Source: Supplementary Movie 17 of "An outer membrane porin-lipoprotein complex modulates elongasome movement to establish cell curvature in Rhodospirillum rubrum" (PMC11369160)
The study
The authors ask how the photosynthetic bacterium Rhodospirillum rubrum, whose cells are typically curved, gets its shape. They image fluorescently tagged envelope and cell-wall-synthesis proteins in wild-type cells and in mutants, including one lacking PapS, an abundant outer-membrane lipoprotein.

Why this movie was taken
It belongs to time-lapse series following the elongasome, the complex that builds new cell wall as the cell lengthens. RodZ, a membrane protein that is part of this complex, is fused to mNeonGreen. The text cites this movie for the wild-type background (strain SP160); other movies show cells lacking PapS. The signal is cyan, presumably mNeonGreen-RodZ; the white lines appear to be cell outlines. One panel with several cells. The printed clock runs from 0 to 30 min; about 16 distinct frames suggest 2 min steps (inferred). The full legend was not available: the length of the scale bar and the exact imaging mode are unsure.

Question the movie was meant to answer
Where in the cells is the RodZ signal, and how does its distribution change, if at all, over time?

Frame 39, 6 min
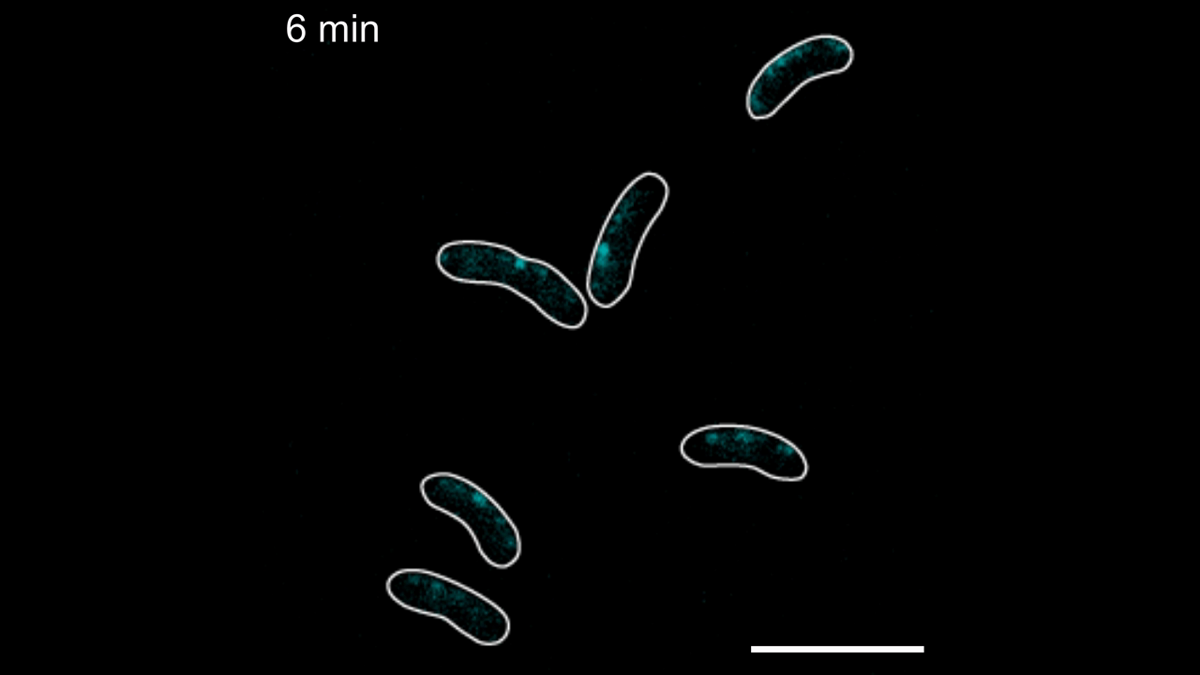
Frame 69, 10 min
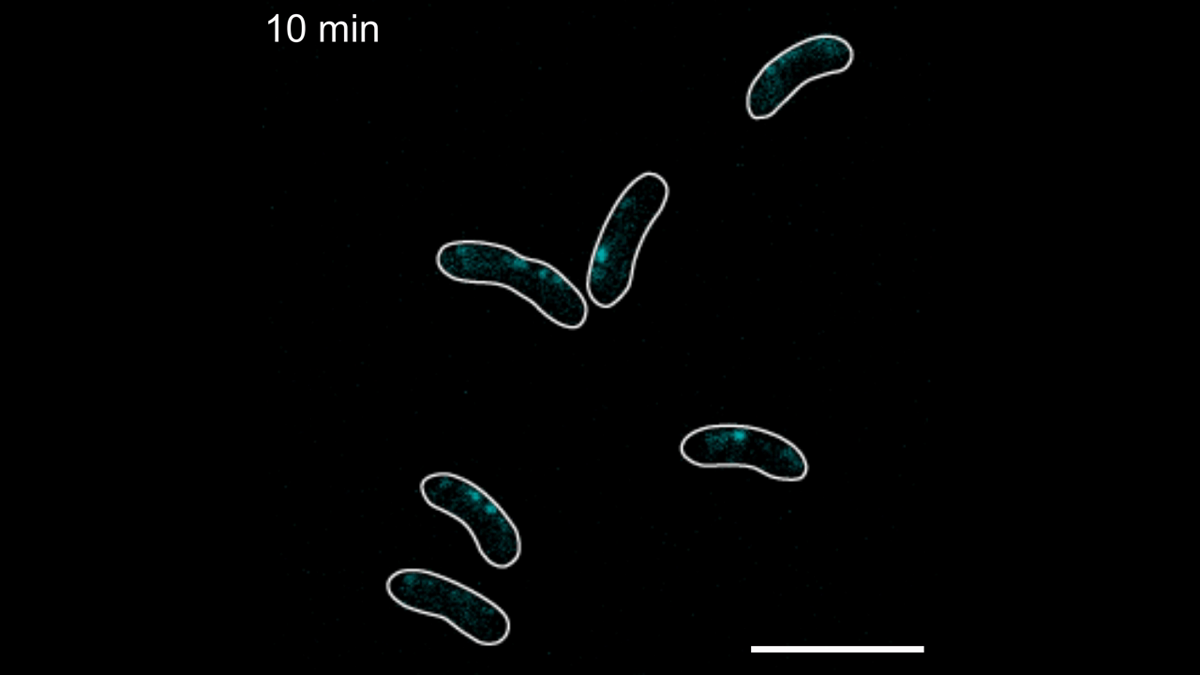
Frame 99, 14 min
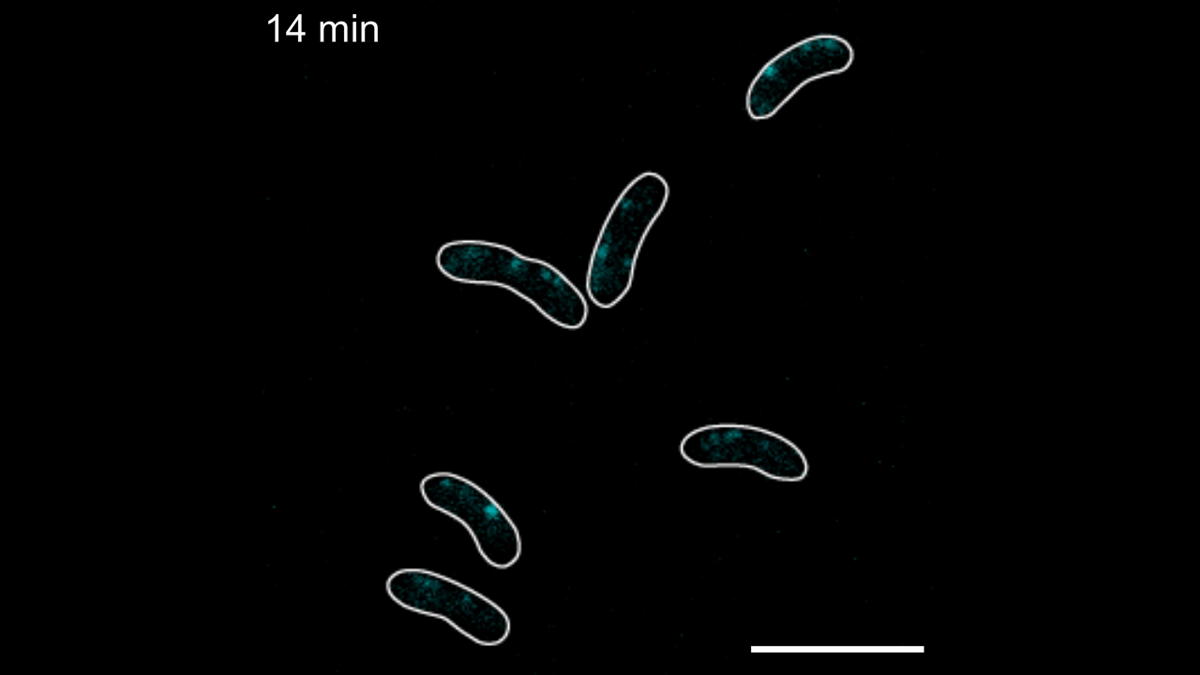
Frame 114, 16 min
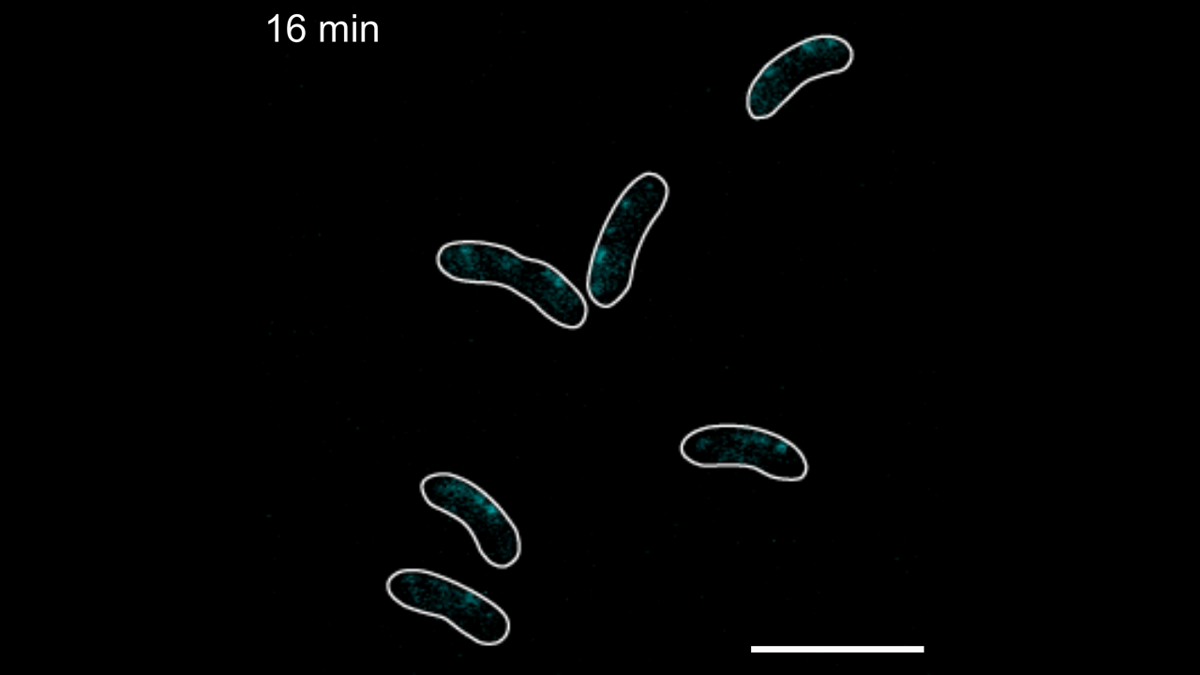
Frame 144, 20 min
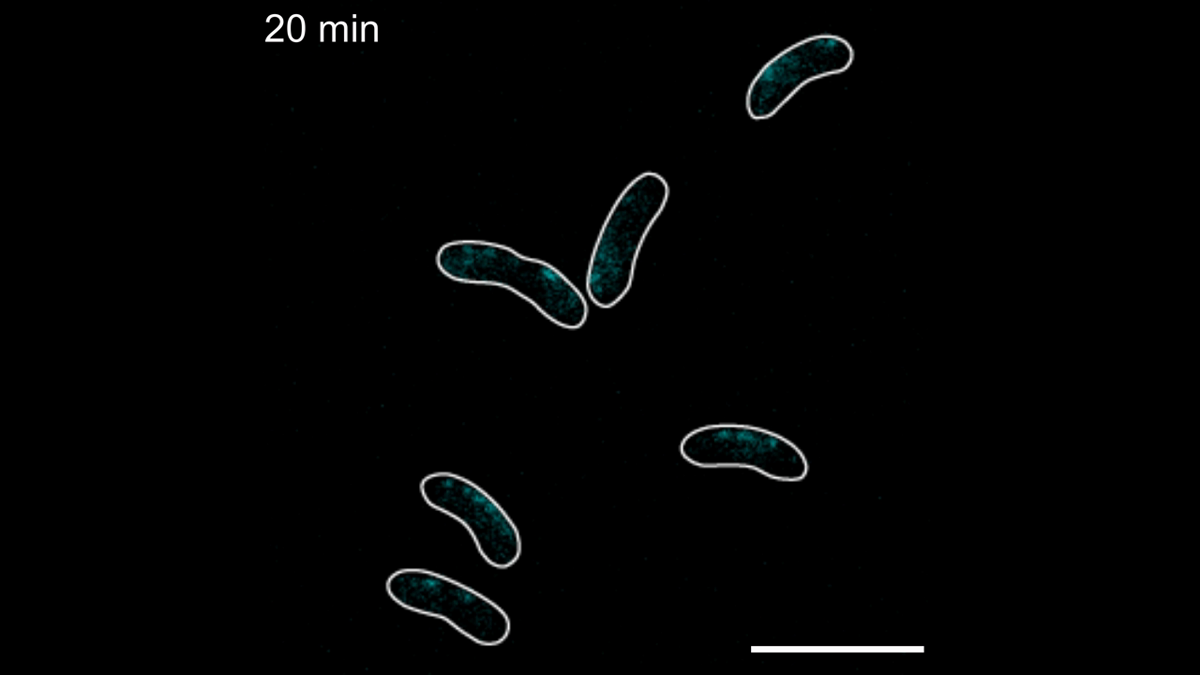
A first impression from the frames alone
One bulge site is repeatedly emptied and refilled with RodZ. A focus stands at nearly the same place on the bulge at 8, 10, 14, 20, 22 and 30 min, with a weak one at 6 min. It is faint or absent there at about 24 to 28 min. The return after several minutes, to about one focus width by eye, suggests a lasting mark in the envelope or wall that outlives each RodZ cluster. Candidates, all inferred, are a local wall defect, an outer-membrane patch or local curvature. The intervals look like several minutes, but there are too few returns to claim a rhythm.

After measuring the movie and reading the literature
RodZ spots briefly favour recently used places
A spot of a wall-building protein does vanish and reappear at one place on a bacterium; its place is no more unusual than the best places in the other cells, although pooled cells show slightly more returns within 6-10 minutes than random placement gives and none beyond that in normal cells.

RodZ marks the machinery that lengthens the cell. The reader saw a RodZ focus on one bulge vanish and return, and proposed a lasting envelope mark. The tests that would show a mark (bleaching the focus, a wall pulse, an outer-membrane marker) cannot be done on this movie; re-occupancy against shuffled positions can.

The event is real, in 1 cell. The movie has 16 images 2 min apart, with drift of about 0.03 µm. The focus sits at 8.01-8.13 µm along the contour from 6 to 14 min, including 12 min, is gone at 16-18 min, returns at 20-22 min, is faint or displaced at 24-28 min and returns at 30 min. A second position 0.45 µm away is lit at 10-18 and 24 min. Dark means local average brightness, not proven absence.

The site itself is not special. Positions with two returns exist in 5 of 6 cells, and the long cell's best position is ordinary against shuffled clusters (3 against 2.50, P=0.48). Its total returns are higher than the null (P=0.035; 0.04-0.05), and it has the highest same-place ratio of the six, which counts against pure coincidence.

Pooled over six wild-type cells, coincidence alone also falls short: returns after 6-10 min number 12.2 against 8.4 expected (0 of 400 shuffles), while those after 12 min or more match chance (4.6 against 4.9). Letting clusters wander raises the expectation to 9.5, explaining part. Both returns of the bulge focus fall in this short class. The same decay appears in the same-place ratio (1.46, 1.22, 1.05) and in position memory, which reaches 0.02±0.03 by 14-20 min. Against this, site-free simulations also give ratios of 1.5-1.9 with wide spread, so the effect is modest and method-dependent. The ΔpapS movie (5 cells) shows an excess too, even at long gaps, so PapS is not needed for it.

I therefore read the bulge as ordinary RodZ dynamics: coincidence plus short persistence, probably RodZ left below detection or a cluster shuffling locally. In one Movie 16 cell foci shift within 20 s, so identity is lost at 2 min sampling. A mark lasting longer than about 10 min finds no support in wild type; weak site preference is not excluded, and the cause is untested.

The paper says foci stay or slowly slide on the outer curve and proposes caging by static PapS; re-occupancy was not measured in what I read, including Figs 8, 9 and Supplementary Fig. 15. A wall cue for Rod-complex initiation was suggested in E. coli.

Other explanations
1. Coincidence alone (about 15%). For: best-site tests ordinary (P=0.25; 0.48; 0.075-0.10 a check at 0.15 µm); my site-free simulations give same-place ratios of 1.5-1.9 with wide spread. Against: pooled excess in checks.
2. One confined cluster wandering within the bulge (about 25%, overlaps the best explanation). For: the paper describes foci staying or slowly moving and proposes short back-and-forth caging; foci shift within 20 s in the one cell of Movie 16. Against: two peaks coexist at 10-14 min; allowing wander removes only part of the excess. A 2 min series cannot follow identity.
3. Lasting wall or outer-membrane mark (about 10%). For: the long cell's own excess; PapS is static over 15 min by FRAP. Against: no wild-type excess at 12 min or more, no memory by 14-20 min. PapS is not required, since ΔpapS shows excess too. No wall or outer-membrane marker in this movie, so untested.
4. Local curvature (about 8%). For: bulge curvature peaks at 0.46 per µm at 8.0-8.2 µm. Against: the maximum is broad, and this cell's brightest early focus sits at the indentation (-0.22 per µm). One cell only.
5. Drift, focus or display artefact (under 5%). Against: drift at most 0.03 µm; the neighbouring position is bright while the site is dark at 16-18 min. Fading weakens late 'absent' calls.

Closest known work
PMC11369160 (source, opened): nearest. Same movie; foci persist, stay or slide on the outer curve, with PapS as cage. Left as new: only a modest pooled excess of same-place returns after 6-10 min.
PMC7089770 (passages opened): E. coli PBP2 binds an immobile envelope substrate independent of MreB; the authors speculate that the cell wall cues Rod-complex initiation. Same idea of a local cue; different organism and protein; repeat occupancy over minutes not seen in the passages read.
PMC6052060 (passages opened): RodZ tunes MreB curvature preference in E. coli; population geometry, not repeat visits.
PMC5876373, PMC7012605 (search abstracts only; not opened): geometry of MreB/RodZ and growth zones.

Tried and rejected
My first version said the returns were chance; the stricter tests went against that and I narrowed it. A check counted single missed detections as gaps; in it cell 1 (total P=0.016) and cell 4 (P=0.048) were also above null. A check required two empty frames; a check counts per position and by gap length, and adds a wander-preserving null. The nulls can place clusters partly off the flank, and positions within a cell are not independent, so small P values are approximate. Simulations have little power unless most clusters use sites; their site-free correlation baseline (0.12±0.05 at 14-20 min) is above the wild-type value, so the model is only rough, and the ΔpapS value (0.21±0.06) is not clearly beyond it. ΔpapS also exceeds the null at 12 min or more (4.4 vs 3.3, P=0.012), opposite to the paper's 'more dynamic' description; with five cells in one sparse, contrast-scaled movie I make no claim. The 2D maximum listing in a check failed at the membrane; only its disc values are used. Not possible here: D-amino-acid pulse, outer-membrane marker, bleaching.

